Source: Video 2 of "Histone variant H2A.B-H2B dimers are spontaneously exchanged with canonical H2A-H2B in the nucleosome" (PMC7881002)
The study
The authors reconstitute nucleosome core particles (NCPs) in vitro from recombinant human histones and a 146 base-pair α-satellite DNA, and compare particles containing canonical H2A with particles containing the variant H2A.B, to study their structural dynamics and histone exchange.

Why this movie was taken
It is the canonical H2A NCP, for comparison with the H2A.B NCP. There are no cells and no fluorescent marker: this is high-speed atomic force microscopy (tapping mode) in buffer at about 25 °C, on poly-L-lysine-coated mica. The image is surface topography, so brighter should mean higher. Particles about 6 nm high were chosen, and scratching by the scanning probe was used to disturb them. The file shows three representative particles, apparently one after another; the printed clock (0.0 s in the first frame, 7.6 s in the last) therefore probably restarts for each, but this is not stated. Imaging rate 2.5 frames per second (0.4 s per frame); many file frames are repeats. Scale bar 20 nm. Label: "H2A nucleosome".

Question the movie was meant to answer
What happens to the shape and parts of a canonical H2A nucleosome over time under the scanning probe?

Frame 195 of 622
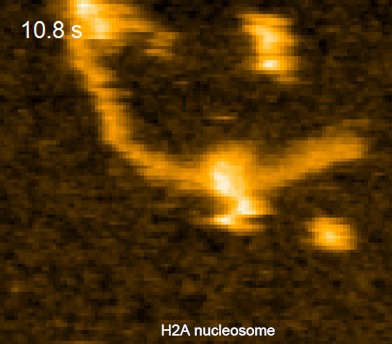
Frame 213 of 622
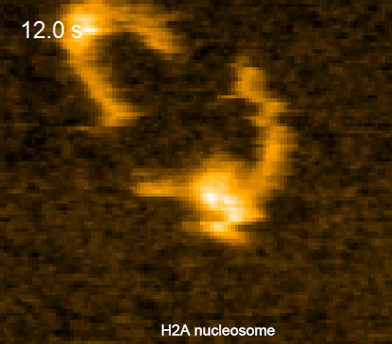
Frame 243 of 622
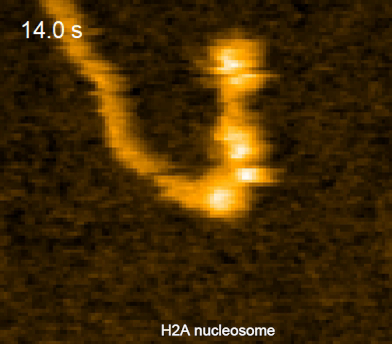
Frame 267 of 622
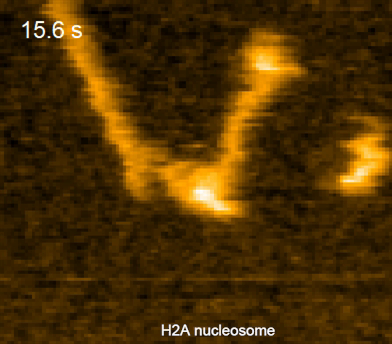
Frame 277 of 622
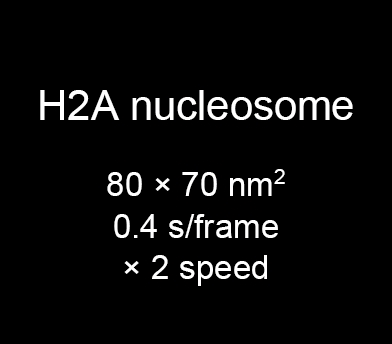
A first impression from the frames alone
The residual histone clamp bends the DNA but seems to hold too little of it for a standard tetrasome wrap. Seen: in the first particle at 12.0 s the two arms outside the body sum to roughly 40 nm, and the body is only about 10 nm across. In the second at 6.4 s the arms sum to roughly 34 nm, and the whole path through the mound is about 42-45 nm. Full 146 bp is about 50 nm. Established: an (H3-H4)2 tetramer normally organises roughly 60-70 bp, which would leave only about 25-30 nm of free DNA, whereas a single histone-fold dimer contacts and bends just under 30 bp. Inference: the clamp may be a half-tetramer, another single histone pair, or a tetramer touching DNA over only part of its path. This questions the tetrasome-like label in the notes. Tip broadening lengthens each arm by a few nm, so the budget is suggestive only.

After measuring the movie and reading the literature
Leftover histones bend DNA but wrap little
In three broken nucleosomes on a sticky surface, the histone lump left at the bend in the DNA shortens the visible DNA path less than a fully wrapped H3-H4 core would in a simple model, but which histones are in the lump, and why the wrap is small, were not tested.

When the probe breaks a canonical nucleosome in this movie, a lump stays at the bend of a V-shaped DNA. The first reader thought it holds too little DNA for a standard H3-H4 tetrasome. The decisive control, reconstituted tetrasomes on the same DNA and surface, does not exist here, and nothing labels the histones. What follows is geometry first and inference second.

Seen: traced with one routine, the path through the mound is 38-47 nm in 16 scans of 3 particles. A model of 146 bp DNA with tip broadening gives 42-46 nm for 20-35 bp held, 36 nm for 45 bp and 29-31 nm for 60-68 bp. All 16 scans exceed the 60 bp model by more than 3 SD; the shortest come close to 45 bp. So about 20-45 bp fits. Magnetic-tweezers tetrasomes cost 22-25 nm (PMC4623960); here the cost is about 0-9 nm.

Against this: the ruler is weak. Bare DNA reads 44-45 nm in three scans that still carry histones, 39 nm in the one clean scan, and about 49 nm by eye in Fig. 3b. Arms are 30 nm or shorter, the reader's own refuting value, in 4 of 16 scans at one threshold and 1 of 16 at another. The arm angle fits 20 bp and 68 bp alike, and mound position fits no single model. Only planar wraps were modelled.

What is the lump? Its volume above the DNA is 1.9 released-blob units in particle 1, halving at 14.0 s when a blob appears on an arm; 1.1 in particle 2; and 1.7 falling to 1.1 in particle 3. At face value particle 2 holds one pair. In a dilation model a tetramer gives 0.8-1.1 and one dimer 0.5-0.8, and the authors put two arrows on that mound. For particle 2 I favour a partly peeled tetramer (about 45%) over one pair (30%). Particle 1 probably starts with more than a tetramer.

The cause is untested. Surface peeling is the ordinary candidate: the mica is coated with poly-L-lysine, and PMC10823521, the nearest paper, states that charged surfaces favour unwrapped states. V and U shapes recur in both other movies, but no DNA budget is possible there.

The source paper pictures the shape and counts dimers (Figs 3-5); I found no DNA budget in what I read. What is left as new is a rough measurement on three particles from compressed video.

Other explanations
1. A single histone pair, about 30% for particle 2. For: face-value volume near one blob; path fits about 27 bp. Against: two arrows in Fig. 4b; dilation model. Disfavoured for early particles 1 and 3 (1.4-1.9 units in 9 of 9 scans, all radii).
2. A normal tetrasome that only looks long, about 20%. For: arms are 30 nm or less in 4 of 16 scans at the loose threshold; the model is planar, so tilted wraps and DNA crossing over the core were not tested; a 68 bp planar loop gives an arm angle of 118 degrees, close to that seen, so the angle does not exclude a full loop. Against: 16 of 16 paths exceed the 60 bp model.
3. Several pairs stuck to bent DNA without a true wrap, about 5% for particle 2, more likely for particle 1.
4. Display or splice artefact: rejected; the scale change is published and lengths do not depend on it.

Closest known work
Nearest: PMC10823521 (passages opened). High-speed AFM of nucleosomes falling to tetrasomes; tetrasome arms sum to 84.0 +/- 5.8 nm on 297 bp (about 101 nm, so about 17 nm missing, my arithmetic); it says charged surfaces favour unwrapped states and speed disassembly. Same: tetrasome remnants and arm lengths. Different: 601 DNA, arms measured in air, larger deficit. Left as new: only a rough DNA budget for three particles on 146 bp alpha-satellite DNA.
PMC4623960 (opened): tetrasome formation shortens tethered DNA by 22-25 nm.
PMC8564334 (opened): dry tetrasomes 1.2 nm high, 10.1 nm wide.
PMC9388122 (opened): pulling nucleosomes yields hexasomes and tetrasomes.
PMC5404918 (abstract only): CAF1-H3-H4 prefers DNA over 40 bp.

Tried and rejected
Mound position inside or outside the V: particle 1 -1.0 to +0.5 nm, particle 2 +0.9 to +3.5 nm; planar model +3.4 to +5.1 for 20-27 bp and -4.5 to -7.7 for 54-68 bp. Particle 1 fits neither, so not relied on. Bend angle: 20 bp (91 degrees) and 68 bp (118 degrees) both fit, so it does not discriminate. Frame 551 angle (curved arm) dropped. The first model's bare-DNA case ran out of frame and was replaced. Counting pairs from volume alone fails: the answer depends on how tip broadening merges and on radius. Of the particle 3 scans, 551 and 593 have blobs on an arm, so their ends are less certain.

